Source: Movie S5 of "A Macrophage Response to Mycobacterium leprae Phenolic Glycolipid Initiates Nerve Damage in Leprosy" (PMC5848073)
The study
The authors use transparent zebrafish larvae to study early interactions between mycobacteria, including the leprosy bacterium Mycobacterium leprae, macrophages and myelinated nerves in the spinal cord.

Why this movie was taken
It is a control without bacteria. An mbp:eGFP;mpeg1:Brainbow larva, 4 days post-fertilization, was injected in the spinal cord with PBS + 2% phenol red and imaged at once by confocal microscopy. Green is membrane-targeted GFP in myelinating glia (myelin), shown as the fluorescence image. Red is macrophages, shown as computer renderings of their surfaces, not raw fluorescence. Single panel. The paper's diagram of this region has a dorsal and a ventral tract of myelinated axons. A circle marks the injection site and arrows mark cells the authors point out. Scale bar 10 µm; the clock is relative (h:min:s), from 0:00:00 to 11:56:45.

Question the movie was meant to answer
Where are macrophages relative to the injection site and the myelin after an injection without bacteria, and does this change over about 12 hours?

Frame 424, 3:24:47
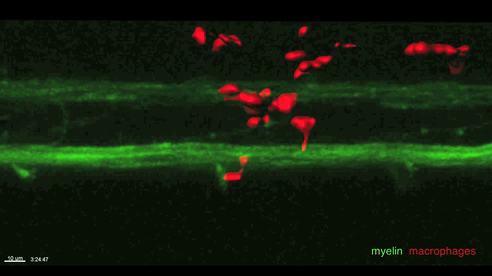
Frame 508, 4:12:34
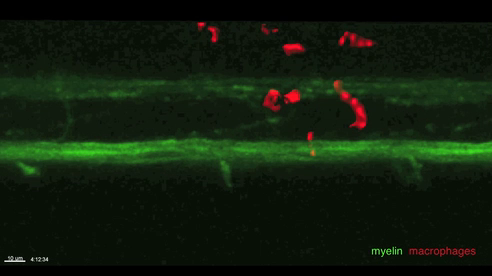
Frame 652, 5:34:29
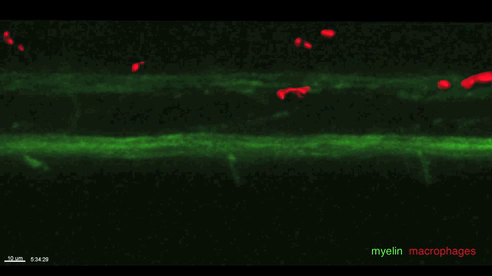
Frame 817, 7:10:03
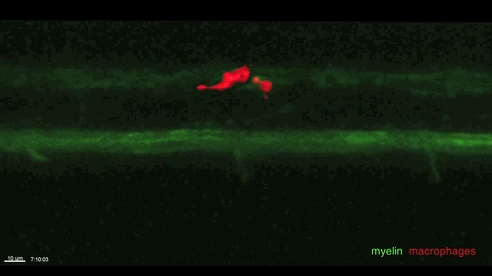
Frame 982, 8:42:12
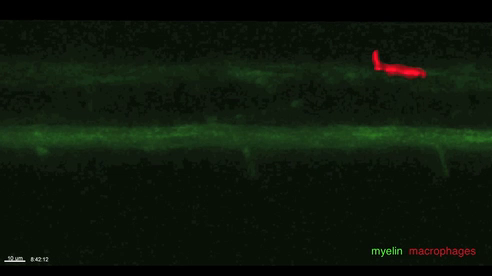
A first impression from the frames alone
Long-stay macrophages shrink in place while newcomers from outside the field render at full size. Between about 3:25 and 6:22, surfaces at the wound and dorsal to the cord dwindle to small pieces, mostly where they sit. The last wound cell goes from a compact body (5:27) to a strip and then to fragments, with no death or exit seen. Macrophages entering from the edges at 5:34, 6:12, 6:32 and 8:42 are large and complete, so a global loss of sensitivity cannot explain the shrinkage. One reading is that residents become flatter, deeper or more ramified, or leave in depth. Another is that cells imaged for hours bleach below the rendering threshold while newcomers arrive unbleached. In that case the control's apparent return to an empty wound would be partly an artefact, which matters for any comparison with bacteria.

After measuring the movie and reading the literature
Some lingering macrophages fade where they sit
In this bacteria-free control, the last macrophage followed at the needle wound in the fish spinal cord dwindles to specks where it sits while some newly arriving macrophages are drawn large and whole, so part of the wound's apparent emptying may be an imaging effect, which these rendered movies cannot prove.

The test that would decide this, the raw red brightness of each cell over time, cannot be run, because the movie shows computed surfaces only. What follows separates what is seen from what is inferred.

When a needle enters the larval cord, macrophages gather at the wound for about three hours, after which the site seems to empty. The paper reads this as clearance. The question is whether the cells left or stopped being drawn.

Rendered red area at the wound falls from about 1800 px per time point at 160-200 min to about 120 px at 360-400 min. One cell could be followed closely. Corrected for drift, it stays within about 10 px either side of one place for an hour while its area drops from 326 px to specks, with rebounds on the way. The dorsal group also breaks into smaller pieces, mostly before 3:25.

Newcomers are a mixed group. Of about 12 edge episodes, 6 exceed 500 px, including 658 px at 5.6 h and 608 px at 9.1 h; the others are smaller. One passes the former wound position at about 490 px, 24 min after the resident was reduced to specks.

A similar case occurs in 1 of 5 other movies. In uninjected S4 one cell averages 307 px early and 93 px late, while a later entrant stays larger but also declines. In S6, infected cells at the wound stay rendered throughout by eye.

Signal loss below a rendering level is my leading account, at about 0.45. Myelin GFP loses 11-13 per cent per hour up to 7.5 h, and the tracked cell's area rebounds as an object near threshold would. Several results oppose it. The cell shrinks far faster than green fades. Green and sharpness recover together late, so focus or depth drift probably contributes. Wound and dorsal areas do not fluctuate together. The movies do not order by imaging dose.

Real departure certainly occurs: large cells crawl off between 3:25 and 4:20, close to the 251 min that spinal microglia are reported to stay at a dying neuron. A body appears mid-field at 6:53 without crossing an edge. Exit in depth cannot be excluded.

The nearest published point is general: bleaching spoils segmentation. Only its possible instance in this control is new. The practical consequence is modest: do not use this one PBS movie as a measure of persistence until raw stacks are read. Figure 5 does not plot PBS, so the paper's main conclusions are untouched.

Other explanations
(a) Real departure sideways or in depth as the main cause, about 0.3. For: large cells crawl off at 3:25-4:20, when the wound total falls most steeply; spinal microglia at a dying neuron stay 251 min on average before moving away (n=4); a body appears mid-field at 6:53 without crossing an edge, so movement in depth or re-crossing of the threshold occurs. Against: the last wound cell stays within about +/-10 px while shrinking. Exit in depth cannot be tested in a projection.
(b) Focus or depth drift of the whole larva as the main cause, about 0.15. For: image drift of 36 px in y and 64 px in x, ventral band width 19 to 22 px, sharpness falling then partly recovering. Against: one newcomer is drawn large at the same x position, but its depth is unknown.
(c) Real change to a flat or branched form, under 0.1. For: the S4 cell becomes thread-like; return to a stellate form after about 2.5 h is published. Against: the end state is specks and the area rebounds.
(d) Death, small: fragments fit, but a 186 px body returns after two dots of 60 px.
(e) Global loss of red sensitivity: not excluded. Large late newcomers argue against a complete collapse, but they may be brighter or nearer the lens, and many late pieces are small.

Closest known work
Nearest: PMC7871415 (opened, passages): bleaching lowers segmentation quality and makes object boundaries hard to estimate. Same mechanism as proposed; generic, not macrophages. What is left as new is only the possible instance in this control. PMC4596833 (opened, passages): infected mpeg1-reporter cells dim until many are undetectable though mostly alive and intact by DIC; a similar false absence, but driven by infection over days; it also mentions bleaching in long time-lapse. PMC4553390 (opened, passages): spinal mpeg1 microglia stay about 251 min at a dying neuron and regain a stellate form; supports real departure or shape change. PMC5848073 (source, opened): same movie, emptying stated, no shrinkage in place. PMC9503817, PMC7604347 and PMC6402705 seen as search abstracts only.

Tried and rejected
Common-gain test: detrended wound and dorsal areas do not covary, nor follow green; frame-wide flicker rejected, and no support for a shared brightness cause. Top clipping: few dorsal pieces touch the top, though the group nears it late. Repeated frames removed by differencing. Exposure-dose comparison across movies: failed, S6 and S4 break the order. Wound-box totals: S6 1185 to 327, S7 peaks at 1739 then 604, S8 rises from 607 to about 1660; boxes are not corrected for x drift and mix recruitment, drift and bacteria, so they give no per-cell test. Not run: automatic linking of all cells by dwell time; raw red intensity (not available). Searches for zebrafish macrophages lost to bleaching gave no direct match.

